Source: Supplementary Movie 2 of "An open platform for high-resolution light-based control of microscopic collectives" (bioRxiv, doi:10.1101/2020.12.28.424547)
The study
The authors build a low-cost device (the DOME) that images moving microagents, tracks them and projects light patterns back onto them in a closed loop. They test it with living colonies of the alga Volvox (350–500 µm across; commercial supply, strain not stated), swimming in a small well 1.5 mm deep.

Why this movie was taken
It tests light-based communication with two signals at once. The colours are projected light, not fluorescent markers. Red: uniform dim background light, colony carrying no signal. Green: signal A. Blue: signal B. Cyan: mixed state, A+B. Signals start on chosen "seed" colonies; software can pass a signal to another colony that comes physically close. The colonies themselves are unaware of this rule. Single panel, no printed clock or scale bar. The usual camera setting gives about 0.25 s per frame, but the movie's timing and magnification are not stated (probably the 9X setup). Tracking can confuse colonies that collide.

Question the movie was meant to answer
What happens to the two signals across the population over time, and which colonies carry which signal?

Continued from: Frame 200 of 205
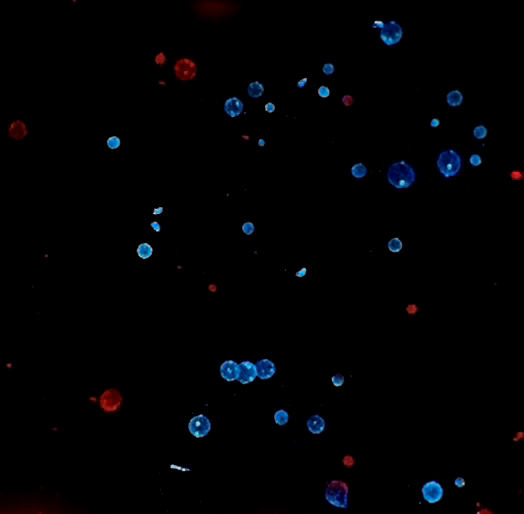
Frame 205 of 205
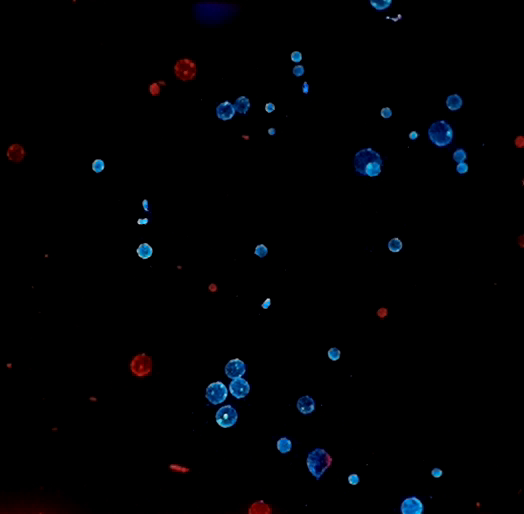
The A+B state holds across the population, and swimming still brings in the odd unlit colony. A small colony gains both signals in one step beside the half-lit large colony, which fills at the same moment, though it later shows an unlit edge. A partly lit small colony in the upper well goes dark, then turns fully A+B two frames later as it nears a small carrier. That leaves about thirty mixed colonies, and none carrying A or B alone.

Most contacts now join carriers that already hold both signals, so they change nothing. Two large colonies slide over each other and part, a fourth joins their group, and all stay A+B.

The motionless rod loses its light, while a blurred, stationary patch at the upper edge turns B, probably tracking errors rather than algal responses. The remaining unlit colonies are far from carriers, except a large one swimming toward the mixed group. The final pattern is probably limited by encounters and tracking.

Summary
Volvox colonies swim by the beating of their many flagellated cells, and their encounters let software pass projected signals between them. No biological signal is shown. If frames are 0.25 s apart, which is unconfirmed, frames 62–205 span about 36 s.

At frame 5, A first marks one small colony and B two neighbours; by frame 62 each signal has its own larger group. By frame 103, swimming and stepwise relays have enlarged both, and the first three A+B colonies appear where a B swimmer meets A carriers. The mixed group grows to seven colonies by frame 122, then stalls as its members disperse. By frame 146, a second meeting zone has joined the first and about seventeen colonies are mixed, because closely spaced carriers relay signals within a few frames. Mixed swimmers later reach the isolated carriers, and about thirty colonies are A+B at frame 205. B alone disappears by frame 182 and A alone by frame 200. Spill, projection lag and tracking errors blur individual transfers, and many apparent gains are old carriers recovering. Lit colonies were not consistently faster or slower than unlit ones, so no living response to the light could be separated from ordinary swimming.

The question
The two signals spread separately, meet, and combine until every visible signal-carrying colony is A+B. Frames 62–99 show separate spread, 103 first mixing, 146 rapid mixing, and 182–205 the loss of single signals. A few unlit colonies remain, mostly away from carriers. Single-signal colonies gain the missing signal, while later recruits often receive both together.

The movie answers the population question clearly and the identity question partly. The first carriers are visible at frame 5, but their later fate is uncertain because colonies enter and leave, crossings confuse tracking, and half-lit bodies are ambiguous. Some signals are lost, one mixed colony briefly reverts to A, and debris is tagged too, so the count is not purely of living colonies.

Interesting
1. A small unlit colony swims up to a nearly stationary large one by about frame 20, stays against it until about frame 152 while moving some 140° around it, then swims away and later gains A+B. The separation argues against permanent attachment; hydrodynamic pairing, weak sticking or stacking at different depths remain. Confidence: high on the sequence, low on cause. Test: image from the side under uniform red light, with flow tracers.

2. Several colonies hardly move while neighbours swim past. One small body stays put all movie, but two others swim in and stop while lit, and a mixed colony pauses around frames 111–122 and then swims on. They may be stuck, injured or hovering, and slowing by light is possible, though some unlit colonies also stay put. Two that kept A converted late, which suggests that motility differences shape encounter rates. Confidence: high that they stop, low on cause. Test: image flagella and flow around them with and without projected light, and record developmental stage.

3. Bright internal bodies shift within rolling colonies (frames 164 and 200). They are probably reproductive cells or daughters, whose weight could affect orientation and swimming. Confidence: moderate on identity, low on effect. Test: image at higher magnification and compare the swimming of colonies carrying and lacking daughters.

